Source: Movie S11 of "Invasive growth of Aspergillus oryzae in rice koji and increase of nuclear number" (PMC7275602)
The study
The authors image the filamentous fungus Aspergillus oryzae, used to make rice koji for sake, both in steamed rice and in hyphae grown on minimal medium. Part of the work looks at how nuclei are arranged in the hyphae and how they behave over time.

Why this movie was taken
It follows living nuclei in the tip compartment (the hyphal cell from the tip to the first septum) of a hypha after 3 days of incubation; a companion movie shows a 1-day hypha. The strain expresses histone H2B fused to GFP, so green marks nuclei (chromatin). Single fluorescence panel; the paper describes Z-stack time-lapse imaging for this type of hypha. About 240 frames; the printed clock runs from 0000 to 01:59. Its units are not labelled; it is most likely hours:minutes, which would mean about 30 s per frame. Scale bar 10 µm.

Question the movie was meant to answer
How do the nuclei in this hyphal compartment behave over time, in appearance, number and position, and how does the timing compare from one nucleus to another?

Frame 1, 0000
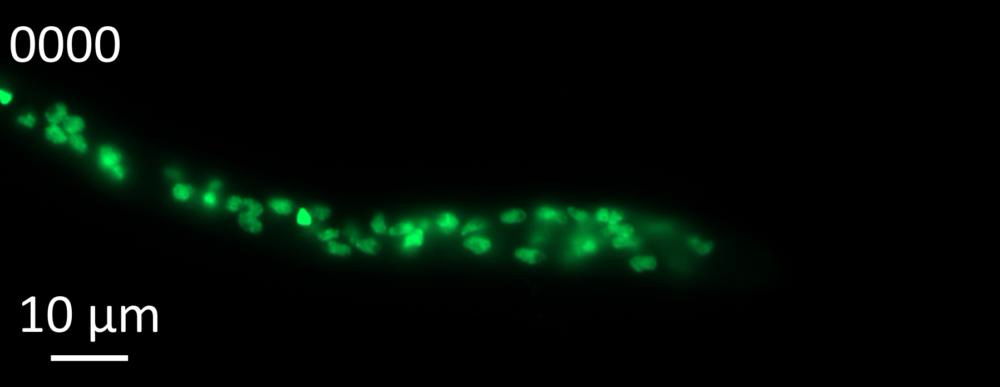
The tip cell of this *Aspergillus oryzae* hypha is a multinucleate compartment: many nuclei share one cytoplasm, with no walls between them back to the first septum, which cannot be identified here. In filamentous fungi generally, vesicles carried to the apex build new wall, while microtubules and motors move and space the nuclei behind it. Nuclei multiply by mitosis without the cell dividing. In *A. nidulans*, mitosis often sweeps through a compartment nearly in step, so the experiment asks whether this more crowded cytoplasm also coordinates its nuclei. H2B-GFP marks chromatin, so condensation should appear as small, bright bodies and segregation as paired masses moving apart.

At the start, a few dozen nuclei occupy roughly 90 µm of hypha, lying side by side and in clusters rather than in single file, with the most apical few micrometres free of distinct nuclei. Most are oval, about 2–4 µm long, with mottled chromatin, suggesting interphase. A few are compact and much brighter, notably one mid-hypha and one at the rear edge of the view. These may hold condensed, possibly mitotic chromatin, but a single frame cannot exclude dense or overlapping nuclei. Hazy signal near the tip probably includes out-of-focus nuclei, so counts are approximate.

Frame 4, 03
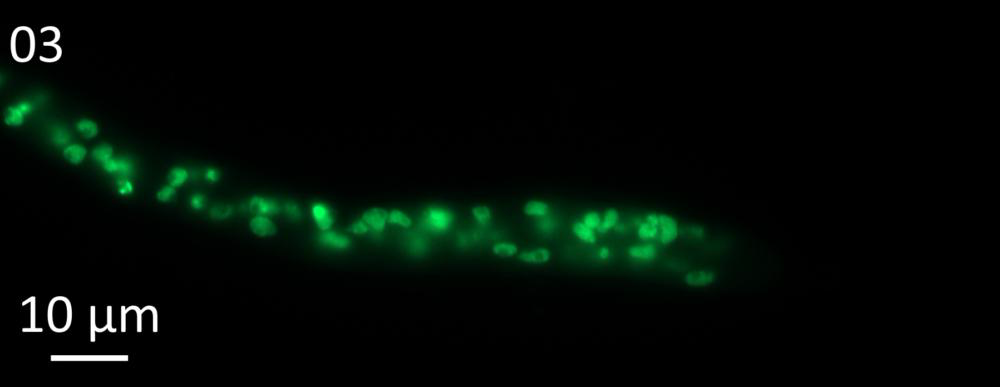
The nuclei are being rearranged individually within the shared cytoplasm, with no compartment-wide mitosis visible. Over three clock units (about 3 min if these are minutes), the rear cluster of four loosens into separate nuclei, while others gather into new groups nearer the tip. Neighbours shift by different amounts, so bulk flow alone is an unlikely explanation. Motors pulling nuclei along microtubules, combined with cytoplasmic flow, probably move them, but neither is labelled, and movement through focus makes it hard to track individuals.

Most nuclei still carry mottled chromatin. Several now look rounded with a dimmer interior, probably where the nucleolus excludes H2B, which fits interphase. The bright mid-hypha nucleus stays compact through clock 02, then appears larger and elongated at 03. The bright rear signal also becomes lobed, and a small nucleus nearby shows intense chromatin spots. These could be isolated mitotic changes, but overlap or focus could mimic them, and no clear daughter separation is visible.

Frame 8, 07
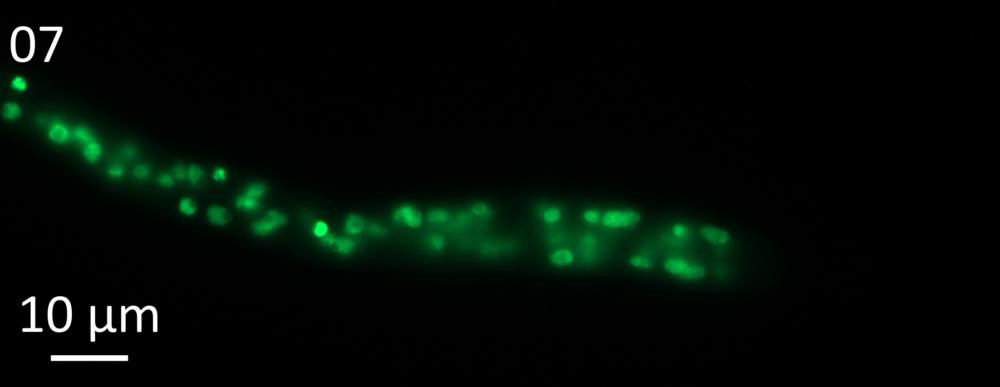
The nuclei near the tip disperse from their clusters and spread mainly along the two flanks of the hypha, still without a compartment-wide mitosis. The two clumps loosen through clock 04–05, and by 07 much of the core between the flanks holds only hazy signal, probably from nuclei at other depths. Nuclei of the apical half also drift together about 2 µm tipward, and the foremost gain about as much, so cytoplasmic flow toward the tip probably carries part of this movement. Neighbours still change places, so local microtubule pulling or flow around central organelles such as vacuoles is plausible too. None of these is labelled.

The mid-hypha nucleus is small, round and intensely bright at 05–07, while its neighbours keep mottled or ring-like interphase chromatin. Its elongation at 03 was therefore more likely overlap or a change of orientation than segregation. A second bright, compact nucleus appears at the rear edge by 06. If these are mitotic condensations, they are isolated and asynchronous, but degenerating nuclei could look alike. No daughter pair can be followed, so division is not established.

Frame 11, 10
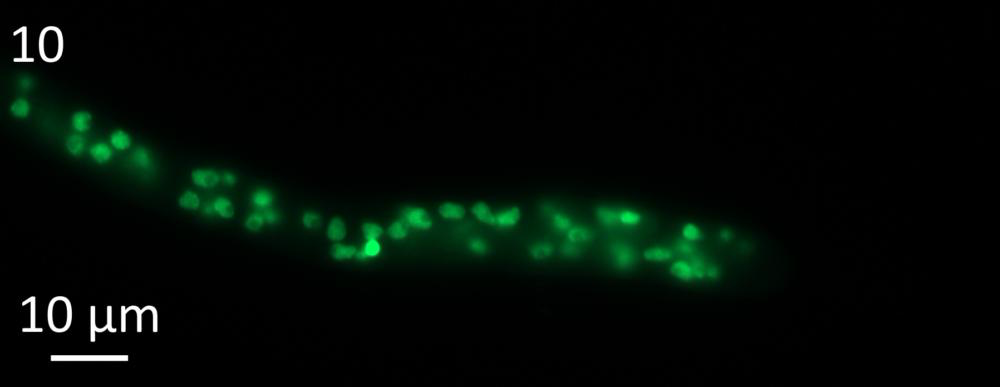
The nuclei drift toward the tip together while still moving at individual speeds. Over three clock units most nuclei of the apical half advance about 1–2 µm, whereas the compact bright mid-hypha nucleus gains about 7 µm and slides past its neighbours. The shared part suggests tipward cytoplasmic flow; the excess suggests that this nucleus is also pulled along microtubules or rides a faster stream, and neither is labelled. Nearer the tip, the flank arrangement is partly lost as distinct nuclei reappear in the core and others group along one flank, so that pattern was transient.

That bright nucleus has stayed round and intense through most frames since the start, without visible segregation. In *A. nidulans*, mitosis takes roughly five minutes, so if these units are minutes, normal mitosis now looks less likely than arrest or degeneration. Two other bright nuclei behave differently: the rear one becomes a crescent at 08–09 and dims by 10, while a small, spotty one farther forward also fades. They may be decondensing or leaving focus; no daughter pair is resolved. Most others remain mottled and interphase-like.

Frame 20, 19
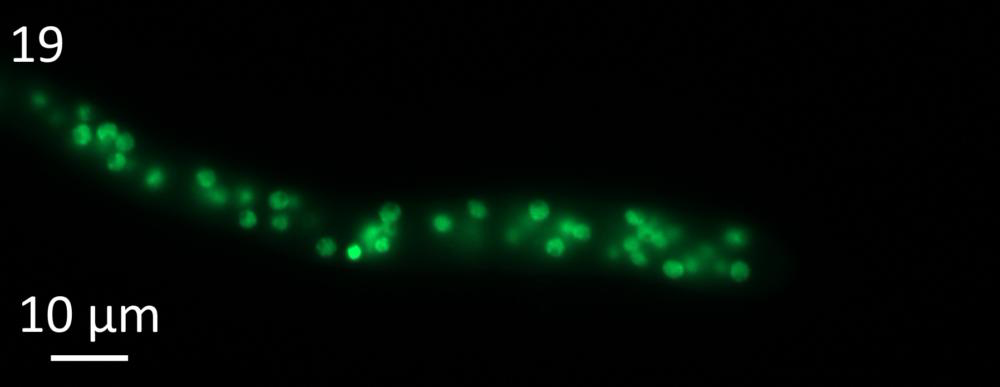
The nuclei keep shuffling individually, but their shape changes as a group. Many that were stretched along the hypha at 10–13, especially in the apical half, are nearly round by 16–19, with mottled chromatin and a dim notch that is probably the nucleolus. Weaker or less directional pulling and shear from motors and flow could let them relax, although rotation could contribute. The file along one flank breaks into spaced nuclei and a new subapical cluster. A few nuclei reach farther toward the apex by 12, then hold roughly that position without clear tip extension.

The intensely bright mid-hypha nucleus cannot be picked out at 14, reappears compact at 16, and ends about 2 µm behind its position at 10. Its earlier advance was therefore not sustained. If it is the same nucleus, its persistence further weakens normal mitosis as the explanation. Small bodies in the subapical cluster at 18–19 could be new daughters or overlapping nuclei; no separation was seen.

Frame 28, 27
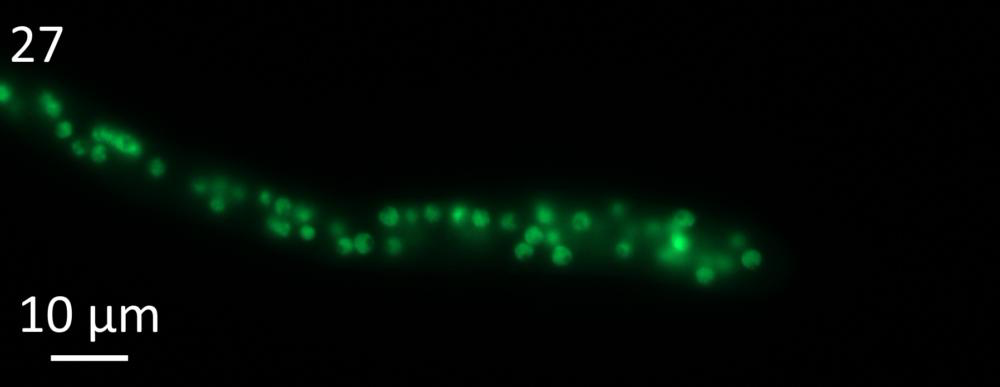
The nuclei break up and rebuild their groups within minutes (if the clock reads minutes), with no shared mitosis. The subapical cluster resolves at 20 into several separate, round, mottled nuclei, so its small bodies at 18–19 were more likely overlapping or partly focused nuclei than new daughters. It has dispersed by 22–24. Farther back, five or six nuclei line up along one flank by 26–27, perhaps sharing a microtubule track or confined beside a vacuole; neither is labelled.

The compact bright mid-hypha nucleus creeps rearward until 24, then moves about 3–4 µm by 26. Nearby nuclei do not retreat together, favouring individual transport. At 27 no equally bright body remains; a dimmer small nucleus nearby may be it, decondensing or out of focus.

Near the tip, one nucleus with mottled chromatin at 22–23 looks brighter and more compact by 26–27. Condensation is possible, but haze suggests overlap. No daughter separation is resolved, and the visible count shows no clear increase.

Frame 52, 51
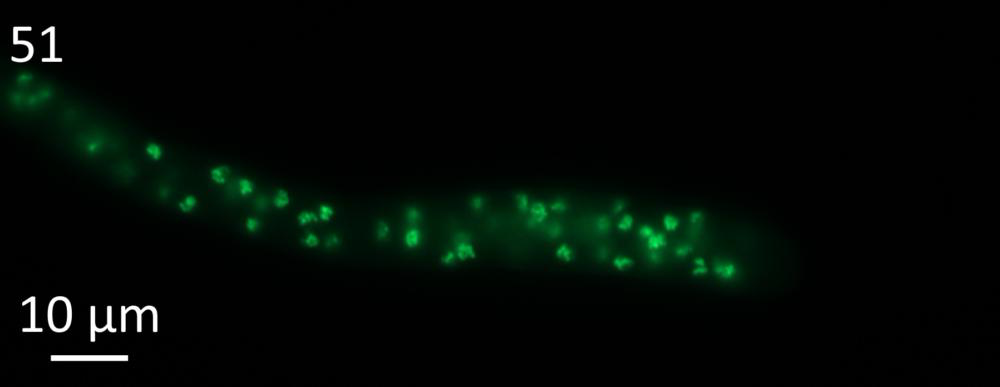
The compartment enters mitosis almost in step, with the tip slightly ahead. Until 47 the in-focus nuclei are smooth, notched spheres; at 48–49 chromatin in the apical half turns lobed while nuclei at the rear edge are still mottled spheres, and by 50–51 nearly every in-focus nucleus is a smaller, irregular clump of bright H2B-GFP lobes, as expected when chromosomes condense. The rear follows the tip by about one clock unit over roughly 90 µm, a fast wave rather than perfect synchrony. *A. nidulans* hyphae also show parasynchronous mitosis (PMC7600787), and there the kinase NIMA promotes chromatin condensation (PMC2018689); here a similar signal probably spreads through the shared cytoplasm, starting near the tip.

From about 39 most nuclei looked evenly filled with a dim nucleolar notch, probably late interphase. They moved individually until 47, then crept least while condensing, with a typical step near 0.6 µm per clock unit. The bright near-tip nucleus looked round and notched by 35, so its apparent condensation at 26–27 was probably overlap. The isolated compact nuclei seen earlier were not the start of this event.

Some clumps look two-lobed, but no daughters have clearly separated by 51, so the stage is probably prophase to metaphase.

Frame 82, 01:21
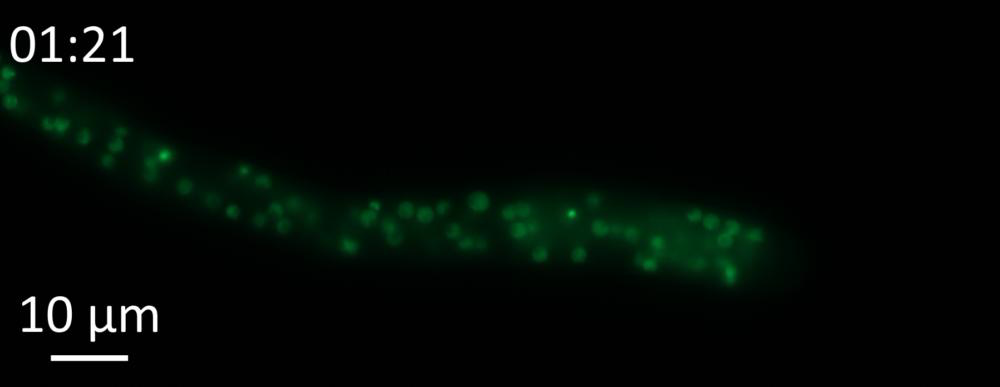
The compartment divides its nuclei and returns to interphase, again with the tip slightly ahead. Sister chromatin separates between clock 51 and 54: at 52 many condensed clumps in the apical half have given way to close pairs of small bright masses about 1.5–2 µm apart, while nuclei near the rear edge still hold lobed clumps and split only at 53–54. By 55–56 nearly all are small, smooth, round nuclei about 1.5–1.7 µm across, so entry to exit takes about six units. Distinct nuclei rise from roughly 40 to about 50 by 52–54 and nearly 60 by 01:10, despite losses to focus; with the paired masses this establishes division rather than simple decondensation. Mitotic kinase activity probably collapses throughout the shared cytoplasm, letting sisters separate and decondense.

By 01:01–01:11 the daughters swell to about 2 µm, dim, and many regain a nucleolar notch, probably as chromatin decompacts and proteins are reimported. They are most mobile just after division, typically stepping about 1 µm per unit until about 01:05 against 0.6 µm during condensation. Meanwhile nuclei first line both flanks, gather into a band across the subapical hypha by 01:06, fill the core by 01:11–01:16, then disperse again by 01:21. A few isolated compact, bright nuclei still stand out, apparently outside the shared cycle; arrest or degeneration remains possible.

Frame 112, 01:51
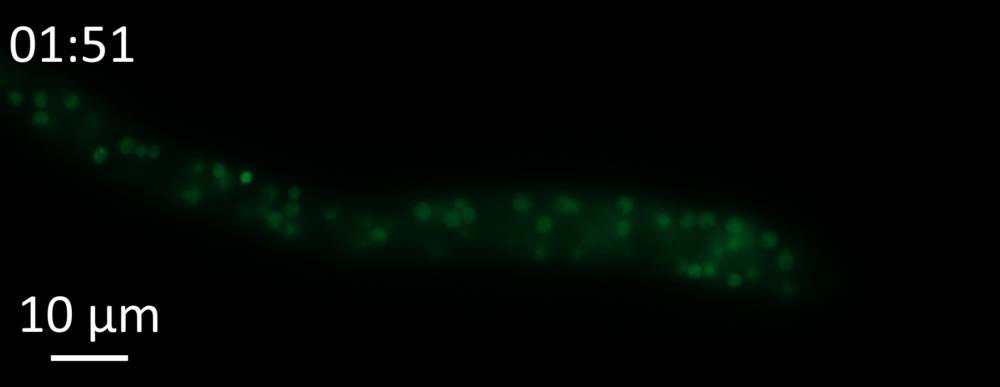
The daughter nuclei remain together in interphase: through 01:51, none of the compartment re-enters mitosis. Nearly all stay round, about 2 µm across, many with a dim nucleolar notch, and no shared return of condensed lobes appears. If the clock reads minutes, the next cycle is therefore longer than the roughly 55 minutes since division. The nuclei are probably in G1 or replicating DNA, which H2B-GFP cannot distinguish.

Individual transport continues. A diagonal file forms behind the tip at 01:26, then nuclei crowd the subapical region from 01:31 to 01:41 before spacing out partly by 01:51. The foremost nuclei lie about 4 µm farther forward than at 01:21, and the diffuse apical signal reaches about as much farther, so they are probably keeping pace with slow tip growth. Fewer distinct nuclei at 01:51 more likely reflect focus and overall dimming, perhaps bleaching, than nuclear loss.

Two compact bright bodies travel in the rear half. At 01:24 they lie about 12 µm apart; the rear one moves tipward and the other rearward, until they are 3–4 µm apart at 01:33. Opposite travel at this scale again favours individual transport. One compact body is still dense at 01:51, unlike a normal mitosis, but which of the two it is cannot be settled in this plane.

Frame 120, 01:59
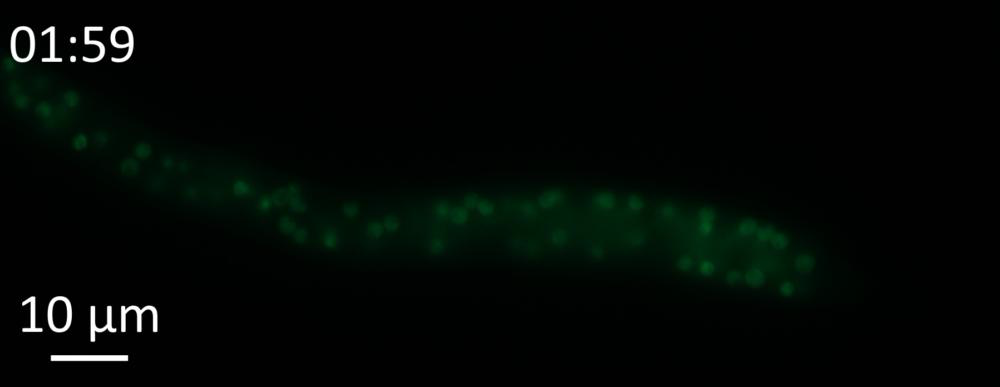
The daughter nuclei finish this pass still in interphase, about an hour after their shared division if the clock reads minutes. Most keep smooth, round chromatin, some with a dim notch, and none begins a shared condensation. Over roughly two hours, the compartment therefore shows one nearly synchronous mitosis, while positioning stays individual.

Near the tip, nuclei leave the core and settle into files along both flanks. Neighbours on one flank move unequally: one advances about 7 µm tipward while another just behind it gains under 2 µm. In the rear half, a bright spotty nucleus slips about 3 µm backward as a nearby file moves tipward until 01:56. This again favours microtubule motors over bulk flow alone. The foremost nuclei gain about 3 µm, and the diffuse apical signal moves forward by a similar distance, which fits slow tip growth.

The compact bright nucleus dims from 01:54 and cannot be picked out confidently at 01:56. A smaller, fainter body nearby at 01:58–01:59 may be it, decondensing or leaving focus, so its fate stays unresolved.

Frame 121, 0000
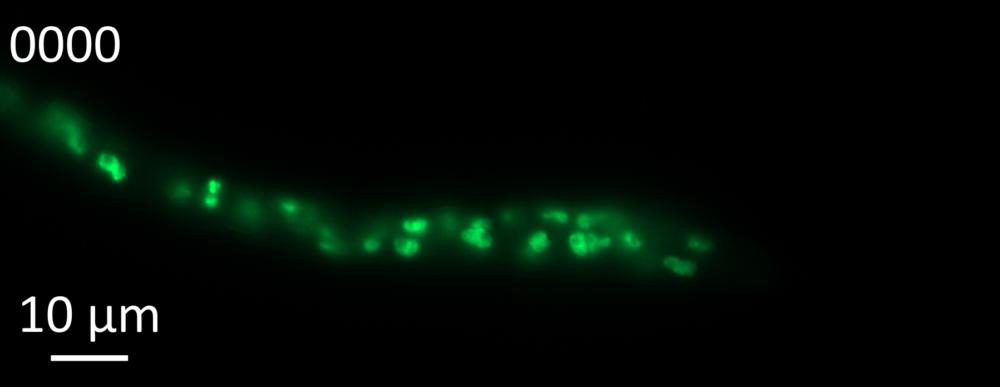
The clock returns to 0000 and shows the same hypha at the same minute at another depth, so this is neither a recovery nor a later state. About half of the nuclei in focus sit where nuclei were seen at this minute before, and the rest are new or blurred. The two passes therefore probably sample neighbouring optical planes through one crowded cytoplasm; each plane misses nuclei and their counts cannot simply be added. Here about 25 oval or lobed nuclei are in focus, against about 35 at the first depth. The first pass ended with about 45–50 small, round ones, which fits one shared division. Their lower brightness probably combines bleaching with H2B-GFP being split between daughters.

The foremost nuclei finished that pass about 13–14 µm ahead of where they stand at 0000, and the diffuse apical signal advanced by a similar distance. This favours slow tip growth with nuclei following, although the wall is not outlined.

In this plane two compact bright bodies lie about 2 µm apart, some 12 µm behind the compact mid-hypha nucleus of the first depth, which is out of focus here. They may be segregating chromatin or two dense nuclei; because this is the start, their origin is unseen.

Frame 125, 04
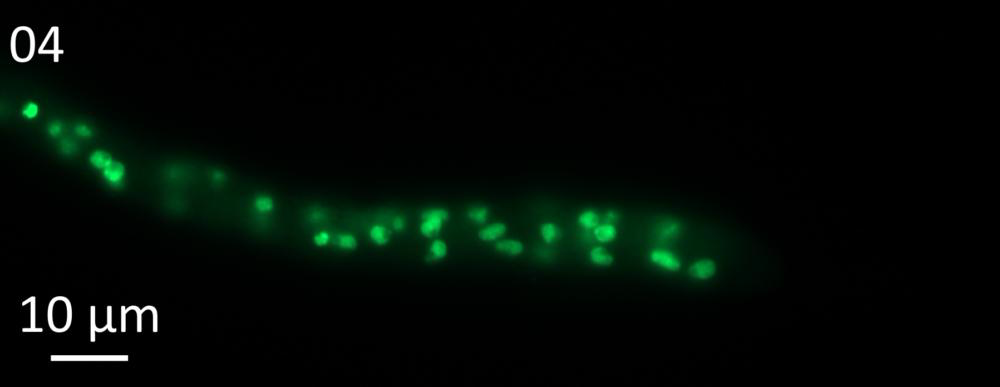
At this second depth too, the compartment shows individual nuclear movement with no shared mitosis. The two bright bodies stay about 2 µm apart through clock 02, then lie about 4 µm apart at 03 as both dim, and neither stays bright at 04. They could be sister nuclei decondensing after an isolated division, but the first depth shows small compact nuclei at nearby places at 03–04, so unrelated nuclei moving apart and out of this plane is the likelier reading. A separate compact body, about 15 µm nearer the tip, stays distinct from 02 to 04, so several dense nuclei are scattered along this stretch.

Near the tip, two neighbouring nuclei at 02 seem to merge into one brighter body at 03, yet two are distinct again at 04. Overlap probably explains this, a warning against reading brightness as condensation. The foremost nuclei shift toward one flank without clear net advance in this plane, probably pulled along microtubules or carried by local flow. At the rear, a compact bright nucleus enters by 01–02 and stays dense.

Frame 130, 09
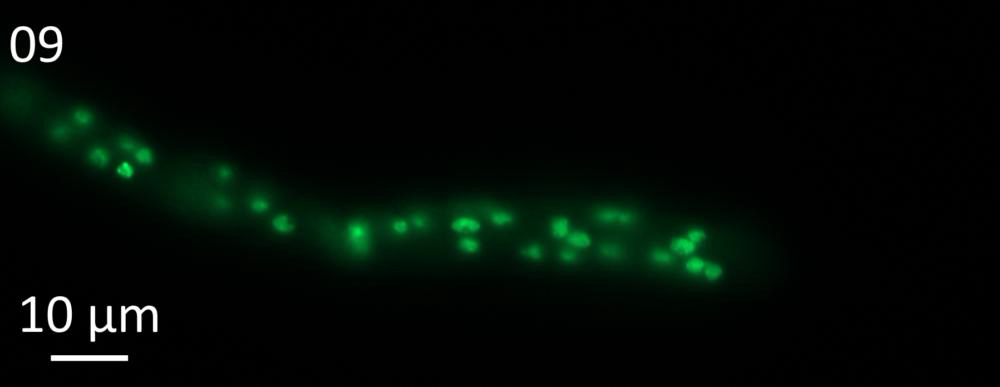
The compartment stays in interphase while its nuclei drift tipward together. Between clock 04 and 09 nuclei in the apical two-thirds advance by about 3 µm, the foremost included, at this depth and much the same at the other, so tipward cytoplasmic flow is the simplest explanation. Individual departures add to it: the leading body lies about 1.5 µm farther back at 09 while neighbours barely move, and farther back nuclei gather into a small cluster by 07 and loosen again by 09. Reversible pulling along microtubules could cause these, but it is not labelled. Notches in several nuclei, probably nucleoli, stay visible to 09, and no daughters separate.

The compact mid-hypha body can be followed from 04. It drifts about 2 µm tipward by 08 and 3 µm more by 09, with hazy neighbours overlapping it. It was already present about 15 µm ahead of the bright pair at 03, so it is not one of that pair.

The brightest rear nucleus shifts rearward at 05 and leaves this plane by 06, when a bright body sits at the same place at the first depth. Beside the rear cluster, a hazy stretch opens from 07; the first depth shows nuclei there at the same minute, so this is a gap in one plane rather than an empty cytoplasm or a vacuole filling the hypha.

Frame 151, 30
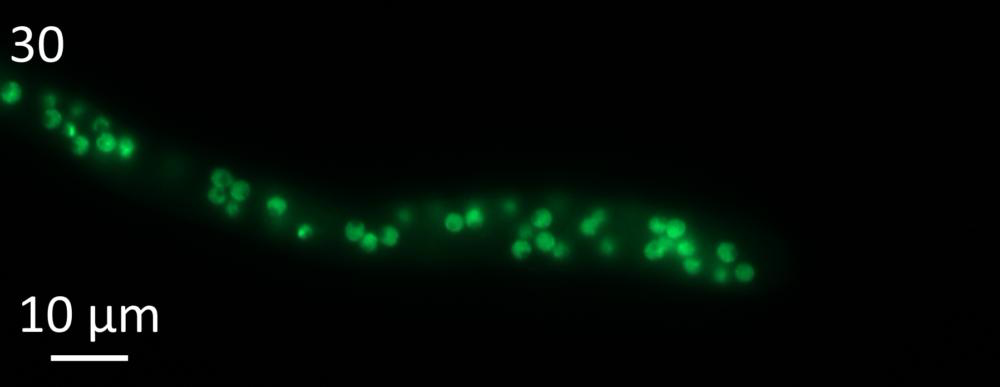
The nuclei round up across the compartment while staying in interphase. Many are oval or bean-shaped at 09–12, but by 23–30 most are smooth spheres about 2.4 µm across with a notch that is probably the nucleolus. Their projected area stays near 5 µm² as they round, so weaker pulling or shear explains this better than growth before mitosis.

Transport remains individual. The foremost nuclei advance about 5 µm by 16, then hold their ground, arguing against steady following of tip growth. A spotty, compact nucleus in the rear half slips back about 3 µm between 16 and 20, then moves about 9 µm tipward by 30, passing neighbours that keep other speeds. Such reversals favour motors on microtubules over bulk flow alone. Another compact body near the rear edge moves about 4 µm tipward from 27 to 30. Both stay dense while their neighbours look like ordinary interphase nuclei.

Roughly 35 nuclei are resolvable here at 30, against about 25 at the start and with no visible division. Nuclei have evidently moved into this plane, so counts from one plane can mislead.

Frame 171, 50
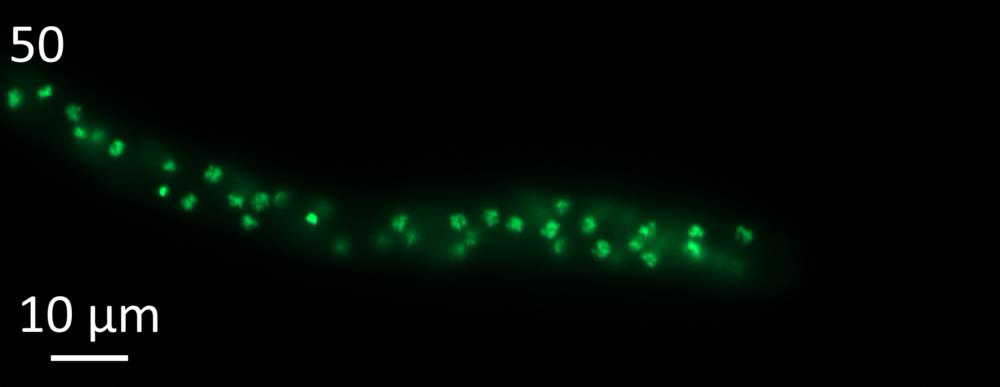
The compartment switches from interphase to early mitosis almost in step, with the tip leading at this depth too. At 47 the in-focus nuclei are still smooth spheres, many with a dim nucleolar notch. At 49 nuclei near the tip are already lobed while those at the rear edge are only mottled, and by 50 nearly all carry several bright H2B-GFP lobes from near the tip to the rear edge. Many lobes surround a dim centre in slightly shrunken nuclei, which suits prophase chromosomes not yet gathered at metaphase. The signal thus crosses about 90 µm in roughly one to two units, probably by rapid kinase activation spreading through the shared cytoplasm. Two compact bodies in the rear half stay round and uniformly dense among the lobed nuclei, so they do not look like part of this event.

Before this, nuclei moved individually. The nucleus-poor rear stretch refills by 43 while another opens farther forward by 47; nuclei occupy that second stretch at the first depth, so these gaps belong to one plane. A compact mid-hypha nucleus, if one body, moves about 5 µm tipward by 37 and back about as far by 40, again suggesting reversible microtubule pulling.

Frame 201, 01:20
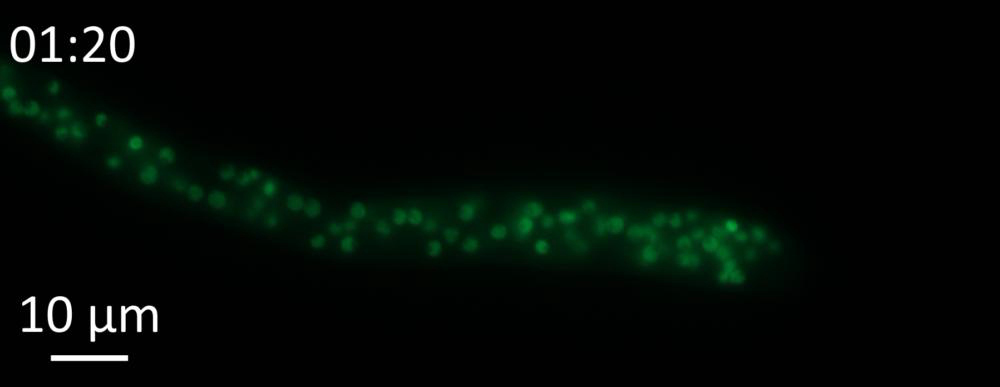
The compartment separates its sister chromatids and forms daughter nuclei in about four clock units. Lobed clumps are still present at 51. At 52 the apical half already holds many small bright masses while the rear nuclei remain lobed, and at 54, at the rear edge, two small bodies about 4 µm apart are still joined by a thin thread of H2B-GFP, as expected for late-separating sisters. By 55 nearly all nuclei are smooth and about 1.5 µm across. Distinct nuclei rise from about 35–40 to 50 or more by 52–54, so division is seen directly as well as counted. Exit thus repeats the tip-to-rear order of entry with a lag of one to two units, probably as cyclin destruction and CDK1 shutdown spread through the shared cytoplasm.

Recovery is slower: daughters reach about 2 µm by 01:00–01:05, then change little. Movement is strongest just after division and slows after 01:05. The foremost nucleus lies about 4–5 µm farther forward at 55, falls back by 01:05 and recovers by 01:20, arguing against simple following of tip growth.

Two bright compact bodies persist through the shared mitosis to 55 without visible lobes or splitting, but cannot be followed to 01:00. Another appears in the apical half from 01:05 and is still there near 01:18. They may be arrested or degenerating; none shows its fate.

